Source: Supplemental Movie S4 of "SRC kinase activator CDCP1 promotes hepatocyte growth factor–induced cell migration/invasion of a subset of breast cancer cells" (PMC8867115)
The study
The authors use human breast cancer cell lines to test what CDCP1 does in the response to hepatocyte growth factor (HGF). T47D cells, which have no detectable MET (the HGF receptor) or CDCP1, were made to express MET from a doxycycline-inducible system, with or without stable CDCP1.

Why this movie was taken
It is one of four time-lapse movies of these cells. Movies 1 and 2 show cells with MET only; Movies 3 and 4 show cells with MET plus CDCP1, so this is the CDCP1-expressing condition. How Movie 4 differs from Movie 3 is not stated. Green is Lifeact-GFP, which labels F-actin. Single panel, inverted microscope. The printed clock, read as h:min:s, runs from -00:15:00 to 05:43:00, about 1 min per frame; zero is presumably HGF addition (100 ng/ml). The supplement says 1 h of observation, which does not match this reading. No scale is given.

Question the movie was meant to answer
How do the actin cytoskeleton and cell membrane behave over time around HGF stimulation in cells expressing MET and CDCP1?

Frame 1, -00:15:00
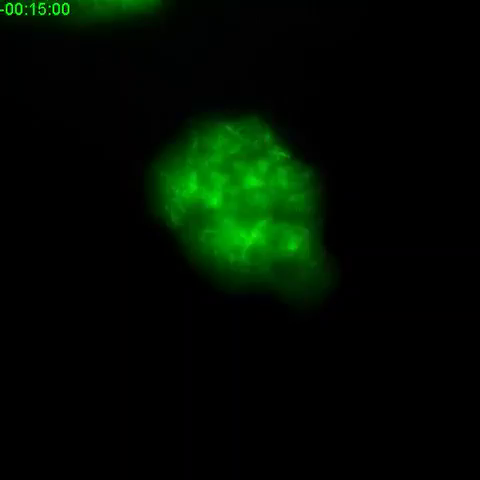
The system is a small, compact island, probably several T47D breast cancer cells held together by cell-cell junctions, as is usual for this luminal epithelial line. These cells carry introduced MET and CDCP1. In other work, HGF binding makes MET dimerise and autophosphorylate, then signal through GAB1, PI3K and Rac to Arp2/3, which builds the branched actin that pushes membrane outward. CDCP1, once phosphorylated by SRC-family kinases, recruits and activates SRC and PKCδ at the membrane. The experiment asks how actin and membrane behave when HGF reaches cells that have both proteins.

Fifteen minutes before presumed HGF addition, the island looks quiet and non-migratory. Lifeact reports short, fine F-actin bundles near the periphery and on the basal side, with brighter patches and a branched accumulation inside; these could be cell-cell contacts, apical actin or simply thicker regions, since out-of-focus light blurs the boundaries between cells. The outline is rounded, and no broad, thin lamellipodium or ruffling edge is evident, so any SRC activity that CDCP1 supplies at rest has not produced obvious spreading. The dim lobe on one side is probably a cell expressing less Lifeact or lying out of focus. A single frame cannot show how dynamic this actin is.

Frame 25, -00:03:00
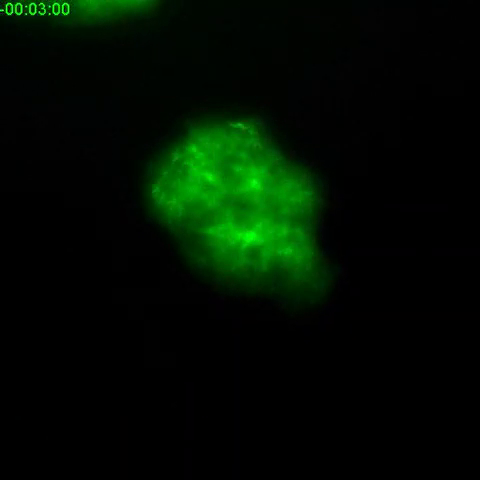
Before HGF, the island holds its shape while its cortical actin keeps remodelling. Lifeact shows short peripheral bundles and small clusters appearing, shifting and fading within about two minutes, first along one shoulder of the island, then elsewhere on the edge. By three minutes before zero, a speckled row of actin lines another stretch of the margin. These are probably small ruffles, microspikes or basal bundles assembling and disassembling locally; slight focus drift could account for some of the flicker.

The branched accumulation inside stays in nearly the same place for all 12 minutes, although its arms change shape. That persistence fits a junctional or apical actin network where several cells meet, but without a junction marker this is a guess.

The outline barely moves, so this turnover yields no sustained protrusion. Basal SRC signalling through CDCP1 might contribute to it, but resting epithelial cells also turn over cortical actin. This restless edge is the baseline against which any HGF response must be judged.

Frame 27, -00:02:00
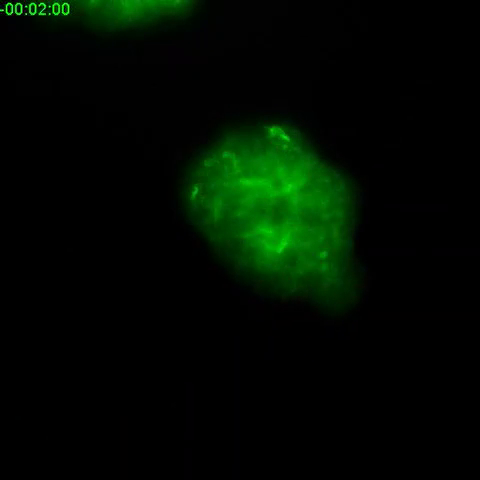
The island has not migrated in this minute. It and the neighbouring cells moved sideways together by about the same amount, so the dish was displaced, possibly as it was handled for HGF addition. The focal plane probably shifted too, which limits what can be read as actin remodelling.

Allowing for that shift, the same F-actin structures are still present. Lifeact now resolves the inner accumulation as narrow bundles meeting at an angle, and the nearby patch as a linear band. Thin lines fit cell-cell junctions or apical cortical actin better than simple thickness does, though no junction marker confirms it. At the margin, the two active sites seen a minute ago persist as compact, brighter actin patches, and a curved structure lies just inside the edge. These are probably small dorsal ruffles or folds, but sharper focus could account for their added brightness.

The outline stays rounded with no lamellipodium, so there is no clear HGF response yet.

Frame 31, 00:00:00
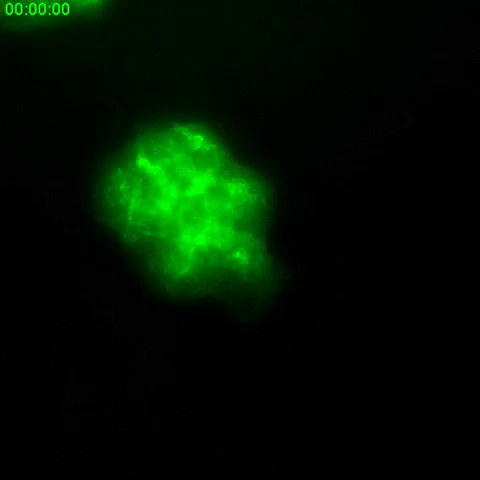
The island reaches time zero with its actin rearranged, but it is too early to attribute this to HGF. In the minute before zero, cortical turnover continues as before: one marginal actin patch fades, the patch at the island's tip changes shape but persists, and the inner band breaks up and brightens at one end. That lability weakens my reading of the bands as stable junctions; dynamic apical or dorsal actin fits at least as well.

At zero, Lifeact is brighter almost everywhere, and broad, thick actin-rich ridges surround darker rounded areas, perhaps nuclei or cell bodies. The island and its neighbour have again been displaced together and the background has risen, so refocusing or changed illumination around HGF addition probably explains much of this. The flank now looks more indented, possibly from slight contraction or a different optical plane. MET can be phosphorylated within minutes of HGF binding, but no lamellipodium has formed. Changes that persist or grow from here would be better evidence of a response.

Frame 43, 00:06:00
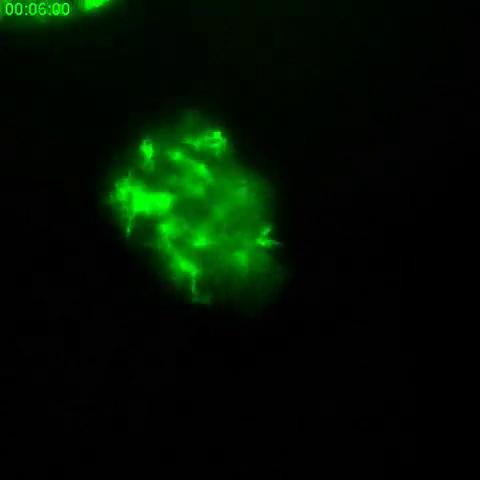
The island now mounts a strong actin response, the first change that clearly exceeds its resting turnover, and its onset within 1-2 minutes of presumed HGF addition fits MET signalling. Lifeact first shows curled ruffles on one flank and at the tip. By 3-4 minutes they form loops and a nearly continuous thin arc along that flank, and by 6 minutes they have condensed into thick clumps, with spiky protrusions on the opposite side. The neighbouring island also gains a bright edge patch, arguing for a shared stimulus, though disturbance from adding medium could contribute.

The loops resemble circular dorsal ruffles, which HGF induces in other epithelia through Rac and Arp2/3; SRC activated through CDCP1 could amplify this, but this movie alone cannot show it. A dense inner patch appears at 3 minutes, grows and meets the marginal ruffles, perhaps ruffles folding inward or local contraction. Actin contrast rises as the diffuse signal dims, partly from better focus. The island barely spreads, so the cells are ruffling, not yet migrating.

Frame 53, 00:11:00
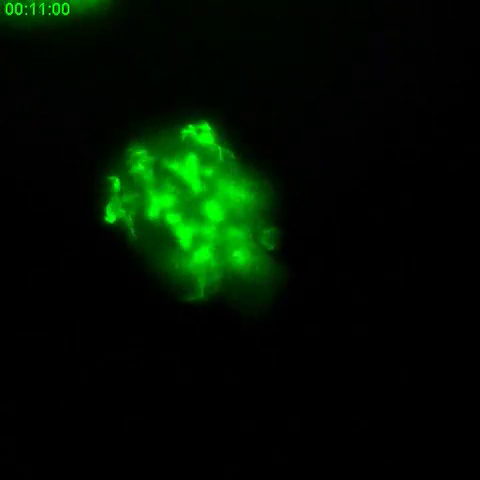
The island keeps ruffling at 11 minutes, so the response has outlasted the initial burst, but individual actin structures survive only a few minutes. The dense flank clump loosens by 7 minutes and by 9 has split into fine curled ruffles at the margin and a separate inner patch, so it was a transient build-up of ruffles rather than lasting contraction. The marginal curls then thicken again, while the tip ruffle persists and changes shape. This fits repeated Arp2/3 assembly and rapid disassembly, probably driven by continuing MET-Rac signalling; any contribution from CDCP1-SRC cannot be separated here.

Lifeact also gathers into several blurred inner clumps, probably dorsal ruffles or cortical actin above the focal plane. On the opposite flank, spikes give way to a small ring by 9 minutes, perhaps a cup-shaped ruffle, a macropinosome or a bleb. The neighbour's bright edge patch has faded, so it offers no evidence of a sustained shared response. The outline barely expands: ruffling still produces no spreading or scattering.

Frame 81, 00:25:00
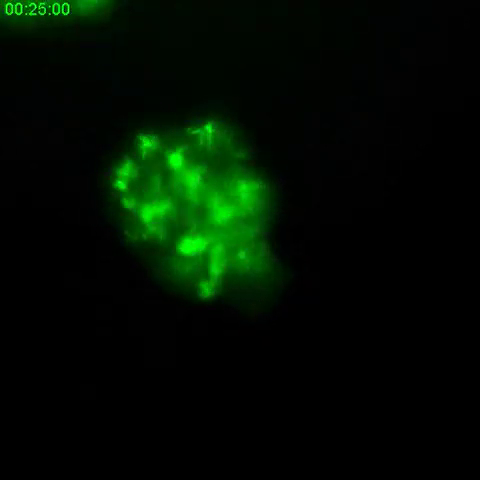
The island is still ruffling at 25 minutes, so the response is sustained, but its sites shift and the marginal ruffles become smaller. Along the flank, Lifeact shows crossed, then fan-like ruffles to 15 minutes and a thin arc at 17-18. By 21 minutes that arc has faded while folds thicken nearer the shoulder, and by 25 only compact clumps line this edge. The tip ruffle narrows to a streak, then a faint spray, while the faint sprays at the opposite end thicken into a dense crescent from 21 minutes. This is probably Rac-Arp2/3 activity flaring and subsiding locally. MET internalisation, known to follow HGF binding, could be weakening the edge ruffles, but so could focus drift.

Inner actin clumps merge into a star-shaped mass by 15 minutes, which breaks up by 21. Such fusion and dispersal suit dorsal ruffles or cortical actin better than stable junctions. The small ring on the opposite flank is gone by 13 minutes, but curved ruffles form close by at 15-17 minutes, so this margin is also responsive; whether the ring was a ruffle remains unresolved.

The outline has barely changed: two dozen minutes of actin assembly have not become spreading or scattering.

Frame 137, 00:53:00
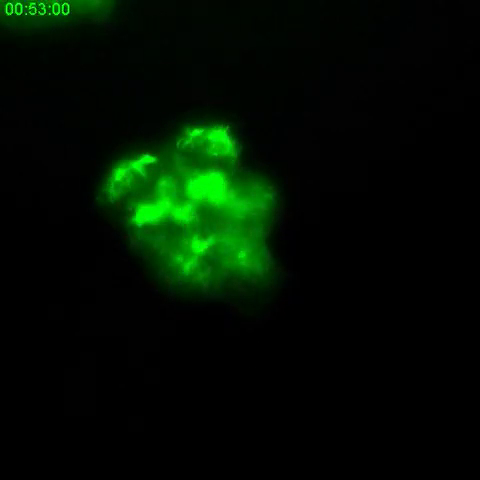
The island shifts from scattered ruffling to two persistent protrusive zones, its first clear change of shape. The tip and upper flank keep rebuilding ruffles: Lifeact shows fine filamentous fans there at 29-35 minutes, thick bars at 39, then ragged, spiky fronts to 53. Meanwhile the shoulder between them loses its actin and sinks inward, leaving two lobes; the flank lobe reaches slightly outward. The opposite end makes a small cup-like ruffle at 29 minutes that fades by 43.

Probably Rac-Arp2/3 activity is becoming concentrated at a few edges, perhaps in two separate cells, with SRC downstream of CDCP1 a possible but untested contributor. The notch could mean local retraction or early loosening between cells, but no junction is labelled.

Inside, actin outlines a dark rounded area at 35 minutes, then thickens into shifting masses behind both lobes, perhaps dorsal ruffles or contractile cortex; blur hides which. The renewed edge ruffles weaken my suggestion that MET internalisation was damping the response. The cells remain together, without broad lamellipodia or scattering.

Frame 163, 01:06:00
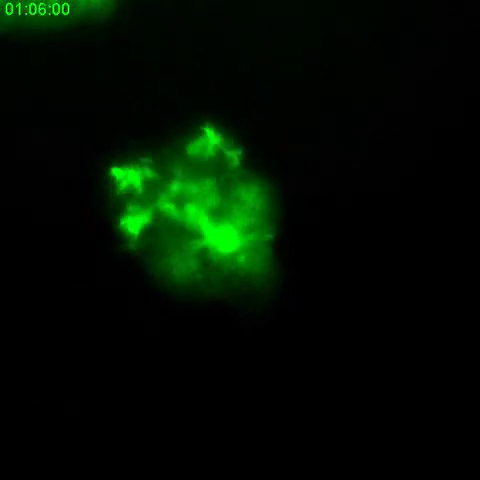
The island keeps its polarised pattern: the tip and upper flank go on ruffling in the same places, so where actin assembles is now more stable than the actin itself. Lifeact shows the flank lobe throwing out a thin, spiky front at 57 minutes, rebuilding an angular edge by 61 and condensing into a clump by 66, with its margin drawn slightly back. Protrusion and withdrawal are nearly balanced here, so the earlier outward reach was not lasting advance. Probably MET-Rac-Arp2/3 activity persists locally while weak adhesion or contraction limits spreading.

Just below that lobe, inner actin bars curl and gather by 59 minutes into a patch that ends at the margin, adding a third active site. The mass behind the tip disperses. At 66 minutes a dense, star-like mass with radiating strands stands deeper inside, where one minute earlier there was only a loose band. It recalls the 15-minute star but forms faster, perhaps by a dorsal ruffle collapsing or by local contraction; a single frame cannot decide. The notch persists, but the cells have not scattered.

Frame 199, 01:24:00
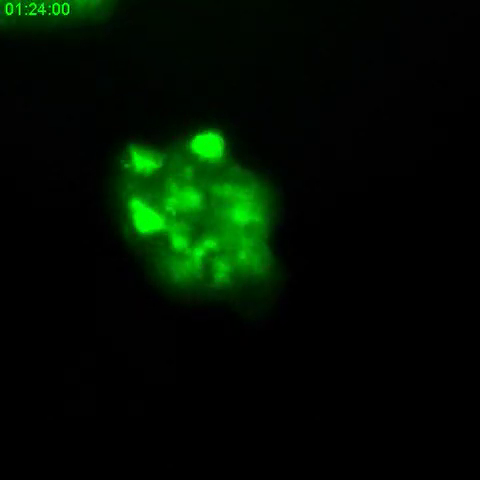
The island keeps its three active edge sites for another 18 minutes, but they change from spread ruffles to compact actin masses, and the margin draws in slightly. At the tip, Lifeact shows forked ruffles at 69 minutes, a rounded, speckled dome at 72, a thick bar along its outer edge at 75, and a dense knob by 84. The dome could be a cup-shaped ruffle, or a bleb whose membrane is regaining an actin cortex. The upper flank fans into thin spikes at 72, curls into a ring by 81, then shrinks inward, while the site below thickens from 78 minutes into a solid wedge. Probably Rac-Arp2/3 assembly continues, but the ruffles fold back or contract rather than adhering; ruffles rising out of focus could look similar.

The inner star is already gone at 67 minutes, so it formed and dispersed within two minutes. That is quicker than most edge structures here and rules out a junction; a collapsing dorsal ruffle fits best, though a brief rise into focus is possible. A zigzag actin band lasts from 78 minutes toward the opposite end. After 84 minutes, the cells remain clustered and have not spread.

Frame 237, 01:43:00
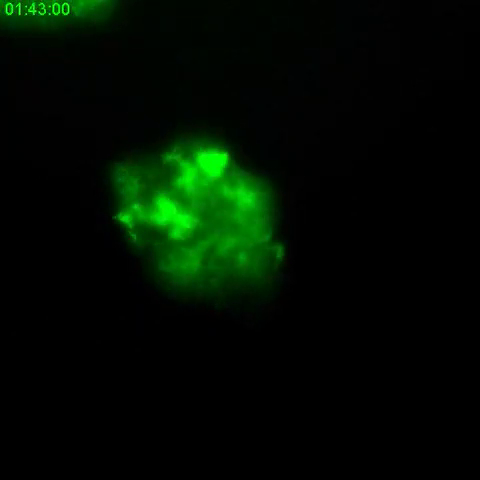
The island's compact actin masses reopen into ruffles, so the condensation at 84 minutes was one phase of a cycle rather than the end of the response. On the flank, Lifeact shows forked ruffles at 87 minutes and a thin fan reaching outward at 91, as the wedge below shrinks. By 93 minutes one crescent spans both sites, then collapses within four minutes to a small knob. A beaded rim follows at 100 minutes, and a faint lobe with a spiky edge at 103. The crescent suggests that these two sites share one continuous edge, so I would no longer count them as independent.

The tip remains active, fraying and then condensing slightly inward. From 91 minutes the opposite flank also makes a small, recurring loop or spike, a modest new active site. Probably Rac-Arp2/3 assembly still outpaces stable adhesion, so edges advance and fold back. The notch has become shallower, which argues against progressive loosening between cells; there is still no scattering.

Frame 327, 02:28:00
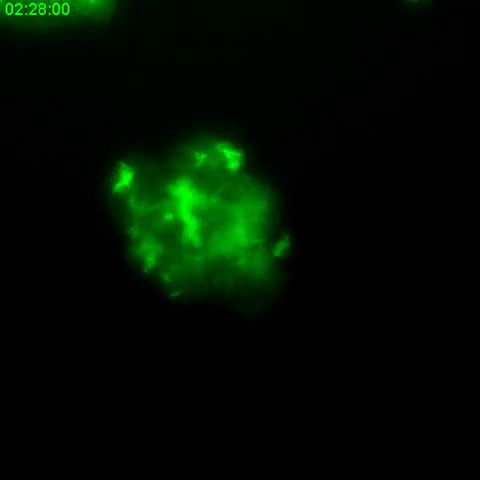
The island keeps ruffling almost two and a half hours after presumed HGF addition, and protrusive activity now reaches more of its edge. Besides the tip and flank, Lifeact shows small tufts recurring at the opposite end from about 108 minutes and along the lower flank from 111. The opposite flank's spike becomes a rounded bud at 133 minutes and remains a small flap, perhaps a cup-shaped ruffle or bleb. Probably MET-Rac-Arp2/3 signalling persists and more edge becomes responsive, though sharper focus at the lower margin could contribute.

The flank lobe repeats its cycle: a straight spike at 108 minutes, an arc of ruffles at 111, a loop at 133, a speckled sheet at 141, then a dense knob. The notch beside it is deep again, so its earlier shallowing was a fluctuation and weak evidence against loosening.

Inside, separate clumps gather into a band by 141 minutes, which loosens and re-forms by 148, perhaps a contact between cells or dorsal actin. The cells remain clustered, so sustained ruffling still has not become spreading or scattering.

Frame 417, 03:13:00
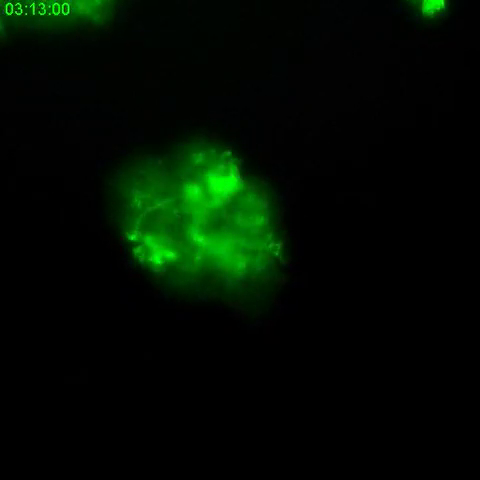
The island is still ruffling more than three hours after presumed HGF addition, but its flank activity moves from the upper lobe to the lower flank. Lifeact shows the upper lobe's dense knob breaking into small tufts by 155 minutes; the lobe remains, largely empty of bright actin by 193, while the lower flank builds separate tufts, a column at 185 and then broader clumps. Rac-Arp2/3 activity has probably shifted along this edge, though the dim lobe may also have left focus.

The tip pushes out twice. A cone capped with actin at 155 minutes is withdrawn by 163; a second, thinner spiked cone appears at 179-181, with a dense actin bar at its base, and is gone by 183. Ruffles then rebuild until a dense mass sits just behind a finely frayed edge. The opposite flank's flap becomes a rounded bud again at 185 and shrinks to speckles. A separate neighbouring cell or island also shows an intermittent bright patch from about 156 minutes, so this activity is not unique to the island.

The inner band breaks up by 155 minutes, making it a poor contact candidate. A thin curved strand that recurs beside the flank fits a cell boundary better, but is unproven. The cells neither spread nor scatter.

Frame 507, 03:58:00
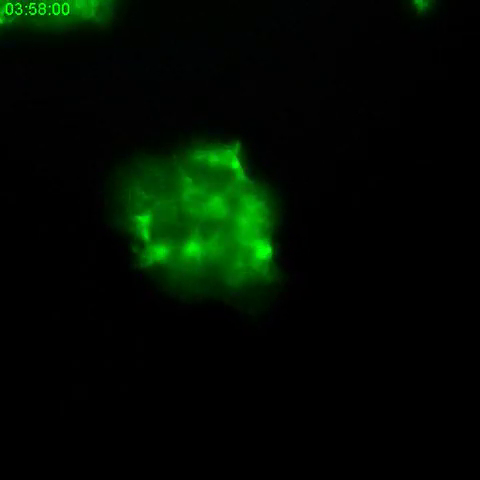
The island repeats its cycle of protrusion and withdrawal nearly four hours after presumed HGF addition, most forcefully at the tip. A narrow lobe filled with dense actin is out at 198-199 minutes and drawn back by 200. Lifeact then shows frayed tip ruffles at 208 minutes and a larger lobe at 212-215 with a star-like actin cap. The cap condenses into a pointed wedge by 223, and the lobe is withdrawn by 231. By 238 the tip has a new angular edge with a spike at its corner. These pushes resemble the earlier cones but last from two to about ten minutes: probably Rac-Arp2/3 still drives extension, but adhesion is too weak to hold it against cortical tension.

The opposite flank alternates small flaps or buds with dense knobs at 215 and 238 minutes, perhaps protrusions folding back. The lower flank keeps re-forming tufts. A central actin mass peaks at 223 and then fades, as dorsal or cortical actin might.

The thin curved strand holds its position from 193 to 223 minutes, strengthening its case as a cell boundary, but is barely detectable by 238 through remodelling or defocus. The cells remain clustered.

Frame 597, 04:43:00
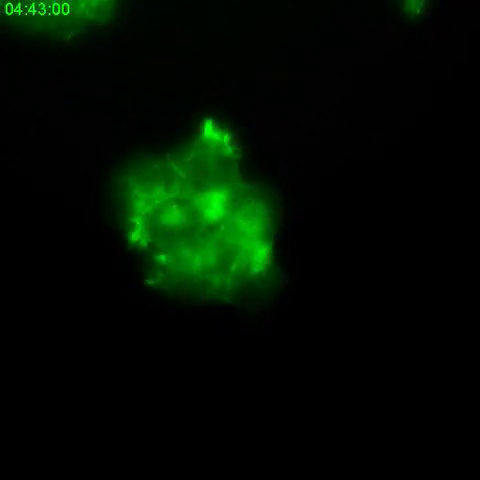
At 4 h 43 min the island is still cycling between protrusion and retraction, and the tip extends again after nearly half an hour drawn in. The tip first loses its edge actin by 253 minutes, while a branched inner mass just behind it reaches the margin. That mass splits into two clumps by 261. An arc then re-forms at the tip by 264-268 and thickens into a bar by 275; by 283 the tip is a narrow lobe capped with actin, leaving a paler base. Earlier lobes came at 155, 180, 199, 213 and 223 minutes, at uneven intervals, so the tip is repeatedly excitable but keeps no clear rhythm. Rac-Arp2/3 activity probably still drives each push.

Paired tufts along one margin join into a beaded edge at 253 minutes and a long arc at 259-261, then collapse to a wedge and separate again around an indentation. One continuous edge thus seems to be breaking and rejoining. The thin curved strand beside the flank is visible again from 241 minutes in much the same place, so its fading was temporary and it remains the best candidate for a cell boundary. A second thin strand beside the tip's base, visible from about 250 minutes, may be a bundle or another boundary. The cells remain clustered.

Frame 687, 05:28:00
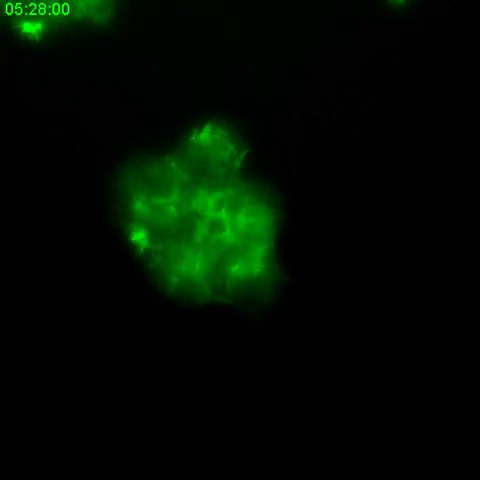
The island now holds its tip lobe out instead of withdrawing it within minutes as before, a change in how its protrusions end. The narrow lobe broadens into a rounded cap by 291 minutes and is still out at 328, about three-quarters of an hour after it formed. Lifeact shows its edge fraying at 298, re-forming as an arc from 305 to 321, then thinning to fine spikes. Probably Rac-Arp2/3 keeps rebuilding this front while adhesion now resists retraction better, though the lobe gains little further ground.

The flank concentrates its actin into one dense block by 291 minutes, which changes shape, splits in two by 321 and leaves a compact knob; the lower tufts largely disappear. The central clumps give way by 328 to a mesh of strands around darker spaces, perhaps dorsal folds or remodelled cortex, although a focus change could reveal it. A neighbouring island shows a brief bright edge patch at 286 and keeps re-forming one from about 296, so late ruffling is not unique to this island. The cells remain clustered.

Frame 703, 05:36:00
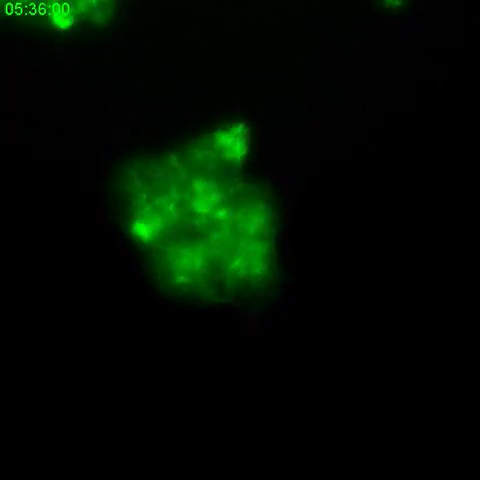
The tip lobe stays out, but its front swings to the opposite corner and the side it leaves draws in. Lifeact shows ruffles thickening across the cap at 329 minutes and condensing into a streak on one side by 331. They thin to fine spikes at 332-333, then re-form within about two minutes as an arc on the other shoulder, which becomes a dense wedge by 336. The lobe changes from rounded to angular, so I overstated its resistance to retraction: only part of the edge holds. Probably Rac-Arp2/3 activity shifts sideways while cortical tension pulls in the unsupported side.

The flank knob rounds into a dense mass by 331 minutes and persists, briefly joined to a curved inner strand at 333, as a ruffle folding inward or a contractile focus might be. The central mesh is lost by 331 and clumps replace it, so it was not a stable network. The neighbouring island's actin patch also travels along its edge. The cells remain clustered.

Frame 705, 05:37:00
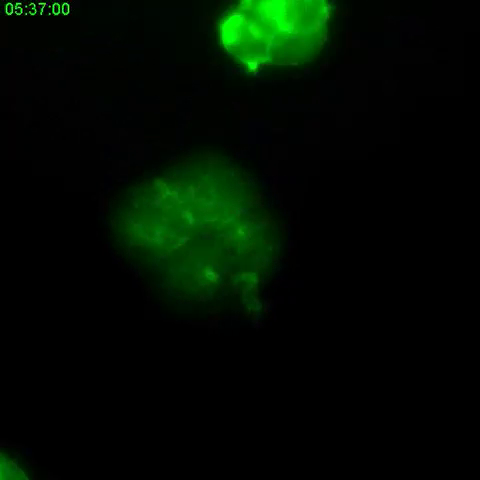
These are different cells, so this frame says nothing about whether the tip lobe held or withdrew. Within one minute the tip lobe and dense flank knob are gone, a large, bright island has appeared nearby and another cell has entered at a distance. The new arrangement matches, in place and in shape, the island filmed in Movie 3 of the same paper, which also carries MET and CDCP1. The imaged field has therefore changed, and the record of the followed island stops, for now, at 336 minutes.

The new central island is compact and rounded, with fine curved actin strands, a few compact foci and a curled ruffle reaching beyond one end; its edges are blurred. Its brighter neighbour has thick cortical actin, internal lines that could be cell-cell boundaries and one pointed protrusion where such a line meets the margin. In Movie 3 this island began ruffling within about a minute of the same presumed HGF addition, so its curled ruffle is probably a late part of that response. These cells, too, remain clustered without broad lamellipodia, though one frame shows no dynamics.

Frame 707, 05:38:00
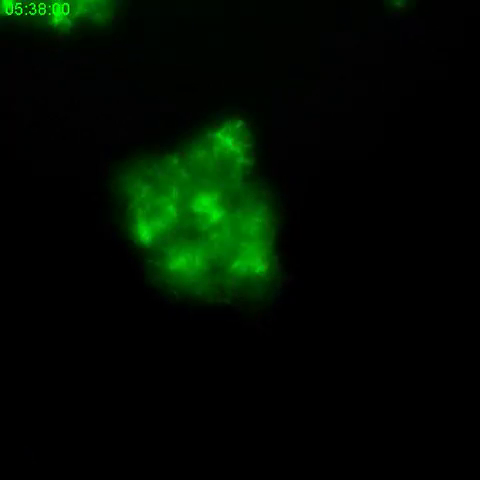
The followed island has returned to view, confirming that the previous frame showed different cells. Its outline again has a protruding tip lobe, a dense actin knob on the flank and inner clumps, with a neighbouring island nearby, all in the places they held at 336 minutes. Nothing that differs from the previous frame should therefore be read as remodelling within one minute.

The tip lobe is still out two minutes after it was last seen. Lifeact shows an oblique actin band across the lobe and short spikes along its edge, so the dense wedge seen at 336 minutes has probably opened into finer ruffles and microspikes, as Rac-Arp2/3 assembly continues there. The flank knob is dimmer and drawn out beside a curved inner strand, so it may be starting to loosen, and a compact central mass could be dorsal or contractile actin, though blur leaves its height unclear. At 5 h 38 min the cells remain clustered, with local ruffling but no broad lamellipodium or scattering.

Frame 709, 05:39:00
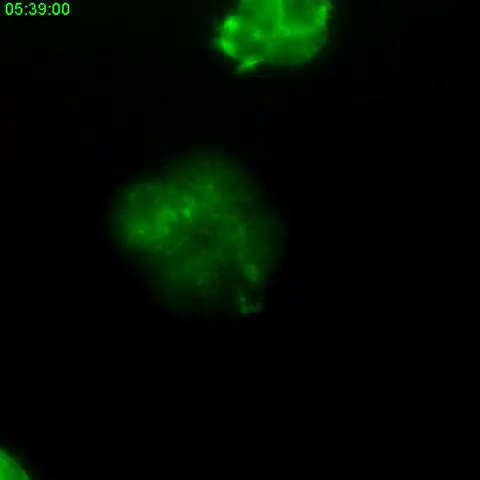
The other field has come back, so the tip lobe and flank knob of the followed island have not collapsed; they are simply not in view. The same arrangement returns, a dim rounded island, a bright neighbour and a distant cell, which again matches the field of Movie 3.

Across the two minutes between views, the central island remains compact while its fine actin turns over. One focus near the end ruffle has gone, and the curled ruffle has become a thin, angular one, consistent with a local patch of Rac-Arp2/3 assembly that keeps being rebuilt; most of the surface is too blurred to judge. The neighbour keeps its thick cortex, internal lines and a short protrusion at its margin, now with separate bright foci along one edge. The persistence of the lines modestly favours cell-cell boundaries, without a junction marker to prove it. Both islands remain clustered, with no broad lamellipodium. Movie 3 shows that this central island was also quiet before zero and has ruffled since, so what is seen here is a late stage of a response, not a resting state.

